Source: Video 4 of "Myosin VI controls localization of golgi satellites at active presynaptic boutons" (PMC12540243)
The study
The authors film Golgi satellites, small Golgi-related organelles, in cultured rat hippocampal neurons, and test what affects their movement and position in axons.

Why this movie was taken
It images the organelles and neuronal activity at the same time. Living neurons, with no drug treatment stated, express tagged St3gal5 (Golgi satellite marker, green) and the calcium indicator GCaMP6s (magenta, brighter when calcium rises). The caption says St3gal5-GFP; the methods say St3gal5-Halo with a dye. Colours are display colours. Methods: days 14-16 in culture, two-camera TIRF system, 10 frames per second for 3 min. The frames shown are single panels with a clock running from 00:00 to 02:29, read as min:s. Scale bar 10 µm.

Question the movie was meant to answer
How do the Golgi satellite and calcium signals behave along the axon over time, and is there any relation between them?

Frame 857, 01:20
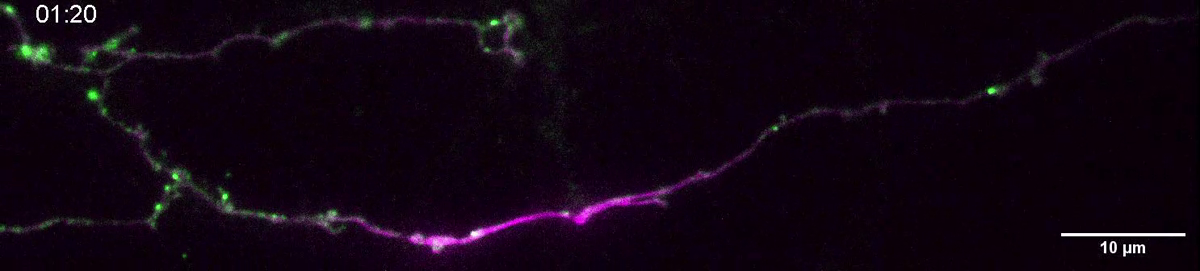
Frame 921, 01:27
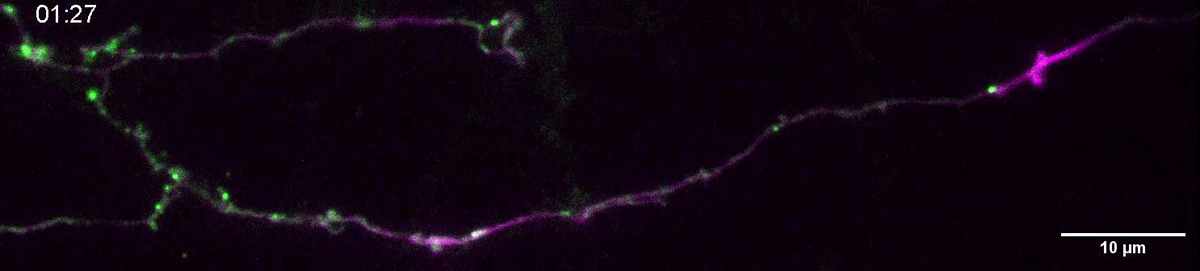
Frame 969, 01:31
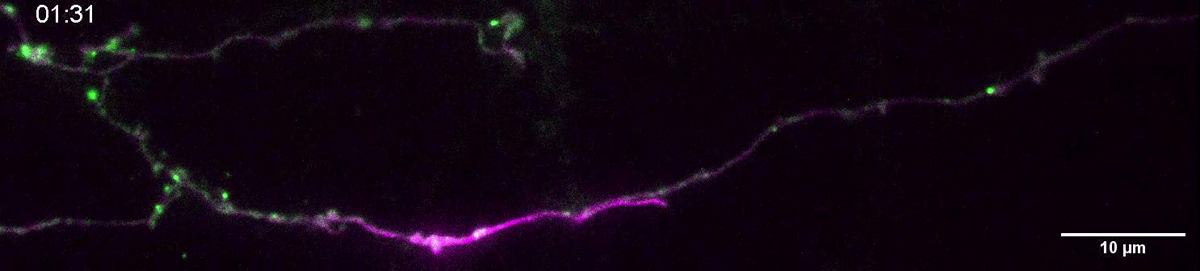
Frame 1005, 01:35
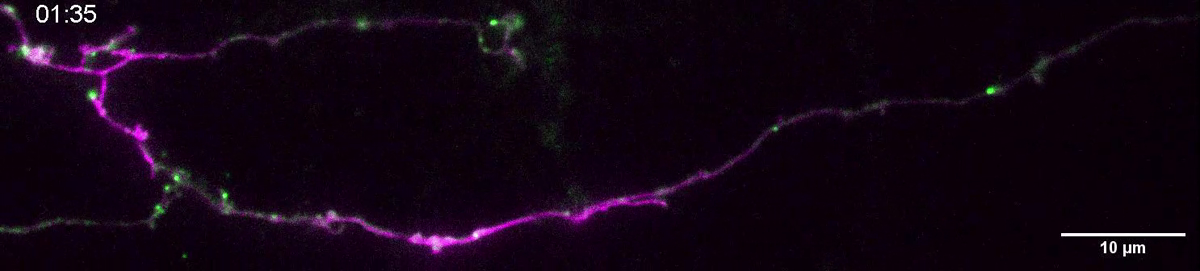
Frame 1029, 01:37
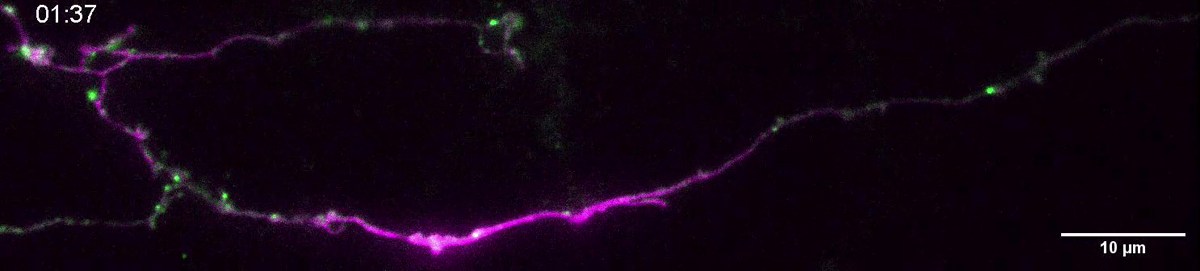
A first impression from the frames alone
Two satellites move in succession into one swelling and stay while calcium is repeatedly high. Seen: a traveller reaches the cluster near 01:04, a cluster satellite departs about a second later, and by 01:17-01:20 the next swelling holds a compact bright signal that remains to 02:29. Notes report both movers slowing and halting as local calcium rises from 01:15. Inference: this could be shared track use, a relay in which arrival triggers departure, or exchange of contents, followed by capture at an active bouton. It is the only clear arrival during a calcium rise, and it is one example. Late GCaMP6s brightness partly hides the pair.

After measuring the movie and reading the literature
Two organelles settle in one busy axon swelling
Two small Golgi-like organelles moved about 2-3 µm along an axon, one behind the other, and parked in the same swelling, which stayed bright for the last 70 seconds; calcium was often high there, but was not shown to stop them, and the paper's own kymograph already shows the event.

What cannot be tested comes first. This movie has one such pair, no presynaptic marker, no label telling one satellite from another, and no blocker. Bouton identity, anchoring and cause are therefore inference.

The event itself is real. A bright satellite travels along the axon for about 50 s and reaches the largest cluster at 64-65 s. When it is about 1 µm away, a satellite at the cluster's far side steps off and creeps on for 7 s. From 68.6 s a second spot leaves the cluster and closes up behind it. The leader runs at 0.58 µm/s and stops in the next swelling at about 74.8 s; the follower stops there at about 77.4 s. The swelling's green rises by about 60% while bleaching lowers a reference spot, and it stays bright to the end. Two lobes show to about 93 s but only one peak from 112 s, so separate bodies, overlap and merging cannot be told apart later on. That the follower is the traveller is inferred.

The calcium link is weak. Swelling calcium begins to rise at 74.3 s, about when the leader stops, but the leader was already running and the follower ran through the rise. Only 1 of 6 stops came with a calcium step (p=0.74 against time-shifted controls), and 0 of 6 starts did. The traveller's speed shows no relation to local calcium (p=0.53). Against this reading: that one stop has a large step, the leader's speed gives p=0.046, and one earlier pause begins at a calcium flash. Six stops cannot exclude a weak effect. Calcium is high for nearly all of the dwell, but also along the neighbouring stretch.

A relay has 1 case in 6 resident sites on the traveller's path; the other 5 stayed within 0.16 µm. In Video 1, 7 of 8 crossings left the resident within 0.24 µm and one was unreadable. Video 3 shows no clear relay.

The paper already plots this event: Fig. 4f shows both tracks converging on B5, and Fig. 4g gives the population result over 20 axons. Amphisomes stop at active boutons in the same kind of neuron (PMC6884526); NPY vesicles in vivo move faster when calcium rises (PMC9718525).

Conclusion: in this axon, two run-and-pause satellites halted at one site. It illustrates the paper's result and adds only the timing of one pair.

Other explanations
(1) Calcium rise arrests the movers: about 15%. For: leader's stop (1 of 6, step +0.95) and the pause starting at the 15.5 s flash. Against: follower moved through the rise; 5 of 6 stops without a step; 32-35 s pause with little calcium.
(2) Relay, arrival triggers departure: about 6%. For: 1 of 6 resident sites on the traveller's path was set moving, when the gap was about 1 µm; the leader also moved again at 72.8 s as the follower closed in. Against: 5 of 6 sites (x=62, 113, 165/171, 237, 260) shifted <=2 px, or 0.16 µm; 7 of 8 readable-or-not crossings in Video 1 left the resident in place, the eighth unreadable because the mover itself paused there.
(3) Departure released by falling calcium: about 8%. dF/F fell from 1.11 to 0.33 before 64.8 s (step -0.58), but it was the only one of 6 starts with such a fall.
(4) Fusion or exchange: cannot tell, about 10%. Two lobes to about 93 s argue against immediate fusion; one peak after 112 s is compatible with merging, overlap, or one lobe having been the swelling's own signal. Single colour, clipped signal.
(5) Display, bleed-through or drift artefact: <2%.
Rivals 1-4 can combine with the main explanation, so these do not sum to 100%.

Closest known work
Nearest: PMC12540243 (source; text passages and Fig. 4 opened). Same event plotted in Fig. 4f and same population conclusion; left over as new: only the timing of this one pair.
PMC6884526 (opened, passages): amphisomes stop preferentially at synaptotagmin-labelled active boutons of rat hippocampal neurons and dwell longer after chemical LTP; different organelle, no simultaneous calcium trace in the passages read.
PMC9718525 (opened, passages): NPY vesicles slow and pause at synapses in vivo, but move faster, not slower, with raised axonal calcium; different organelle and preparation.
PMC6823667 (abstract only): crowding by stalled organelles can impede axonal cargo.
No paper on a Golgi-satellite relay turned up in three keyword searches, a limited search.

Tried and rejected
First kymograph path ran off the axon; redone. Automatic trace of the follower jumped to the leader after 66 s; replaced by following the rear peak. Apparent hand-offs in the first Video 1 kymograph were the same path fault (corrected). The x=289 displacement figure in a check is meaningless, as that resident had left. In Video 1, the second mover's crossing at x=130 was unreadable. My earlier reading that the pair stays separate is withdrawn: one peak from 112 s. Stop and start detection uses one speed threshold (0.2 µm/s); some listed stops are the creeping pair seen twice, so the six are not independent.

